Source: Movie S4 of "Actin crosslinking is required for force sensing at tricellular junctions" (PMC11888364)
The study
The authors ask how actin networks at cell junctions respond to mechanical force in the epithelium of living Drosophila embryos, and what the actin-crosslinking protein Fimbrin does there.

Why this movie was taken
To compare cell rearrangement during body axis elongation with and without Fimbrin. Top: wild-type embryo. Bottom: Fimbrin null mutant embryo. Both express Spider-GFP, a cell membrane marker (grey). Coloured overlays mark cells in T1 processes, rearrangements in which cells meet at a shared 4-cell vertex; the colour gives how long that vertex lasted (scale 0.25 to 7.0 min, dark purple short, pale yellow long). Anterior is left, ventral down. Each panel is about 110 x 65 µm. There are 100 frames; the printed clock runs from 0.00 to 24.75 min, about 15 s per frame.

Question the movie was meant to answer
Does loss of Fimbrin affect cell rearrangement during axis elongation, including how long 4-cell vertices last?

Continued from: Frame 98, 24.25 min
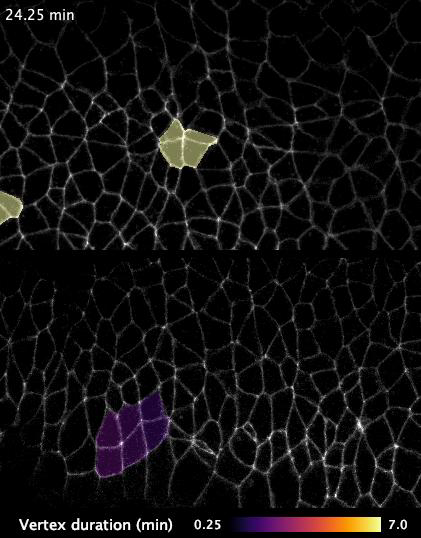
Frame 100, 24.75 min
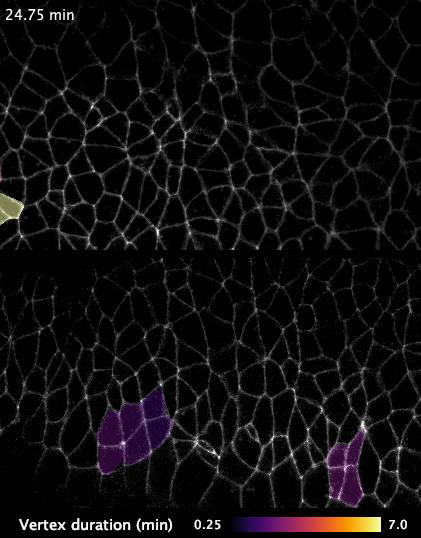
Wild-type cells let go of their last central long-held vertex, while Fimbrin-null cells start another short-lived T1. The wild-type near-7-min quartet loses its mark at 24.75 min, although no new edge is clearly resolved there. It had been marked since 13.50 min, about 11 min. Because marks usually outlast the assigned lifetime by only about 1.5 min, this vertex was probably held for more than 9 min, so the palest colour means 7 min or more. Another prolonged wild-type quartet persists at the anterior edge.

In the mutant, a posterior-ventral quartet of roughly 2 min lifetime appears at 24.50 min, and the anterior six-cell group still converges. That lifetime outlasts the recording, so late T1s were not left unmarked merely because the clip ends.

Across these two embryos, Fimbrin loss left neighbour exchange possible, but prolonged vertices became largely a wild-type feature after the first minutes, and the mutant sheet lengthened less overall. Fimbrin-crosslinked actin may let junctions sustain tension, holding linked vertices together, but this pair alone cannot establish that.

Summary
The germband epithelium lengthens the body axis as cells exchange neighbours. Known from other work, myosin II shrinks vertical edges into four-cell vertices, and new head-to-tail edges then grow; Fimbrin crosslinks the actin through which junctions bear this tension. Both embryos start as intact sheets with dorsal-ventrally stretched ventral cells (0.00 min), are stretched further until about 2 min as they move ventrally, and begin T1s by 1.00 min. At first both hold some junctions: the Fimbrin mutant has neighbouring vertices of roughly 7 and 6 min, released by 9.50 and 14.25 min. The mutant makes no new T1s from about 7.75 to 8.75 min while wild type adds about eight, and wild type then accumulates linked, prolonged vertices (12.50, 17.50 min). From 14.25 min the mutant's marked vertices last about 3 min or less, often stacked along the dorsal-ventral axis. Wild type releases several long-held vertices around 19.00–20.25 min and its last central one, marked for about 11 min, at 24.75 min, while the mutant starts new brief T1s from about 22 min. Over the recording the wild-type tissue in view stretches about 1.9-fold along the head-to-tail axis and the mutant about 1.5-fold, the mutant lagging most in the first minutes.

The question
Partly. Fimbrin-null cells still form and resolve four-cell vertices, including linked ones, so rearrangement is not blocked. Vertices tend to be shorter-lived and fewer at once without Fimbrin: more than a third of the roughly 45 wild-type vertices last 4 min or longer, against three of the mutant's roughly 37. At 12.50 min wild type has many vertices of roughly 4–7 min and the mutant one; at 17.50 min wild type has several and the mutant none. The 7.50 min frame is the exception, since the mutant then holds two of the longest. The mutant sheet also extends less. This would fit Fimbrin-crosslinked actin stabilizing vertices under load, but tension and actin are not imaged. In the study's companion movie, cells with an altered Fimbrin (K588R) hold most vertices for 6 min or longer, while its control embryo has mostly briefer vertices than this wild type. Fimbrin may therefore influence vertex duration in either direction, and control embryos, or their different markers, also vary. With one embryo per genotype and possible region differences, the size and generality of the effect remain unsettled.

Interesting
First, linked wild-type vertices usually release singly (the middle of one cluster at 16.75 min), but two adjoining ones let go together at 19.00 min. Resolution may be controlled per junction, with occasional tension coupling. I am moderately sure of the pattern, unsure of the cause; laser-cutting one edge while imaging myosin and E-cadherin would test it.

Second, the mutant's two prolonged vertices were side by side and early; no later ones were marked. Another crosslinker or local low tension might stabilize junctions initially. Confidence is low; mapping lifetimes by position and time in many mutants, with myosin imaging, would test it.

Third, the mutant sheet lengthens less than wild type (by 3% against 8% in the first 2.75 min, and about 2% against 3% per minute around 11 min) although its vertices resolve sooner. Quick resolution therefore does not by itself speed extension: the mutant may start fewer exchanges, grow shorter new edges, or stretch its cells less along the axis. I am fairly sure of the difference between these two embryos, unsure that Fimbrin causes it; full tracking that separates cell shape change from intercalation in several embryos, with posterior midgut pull blocked, would test it.

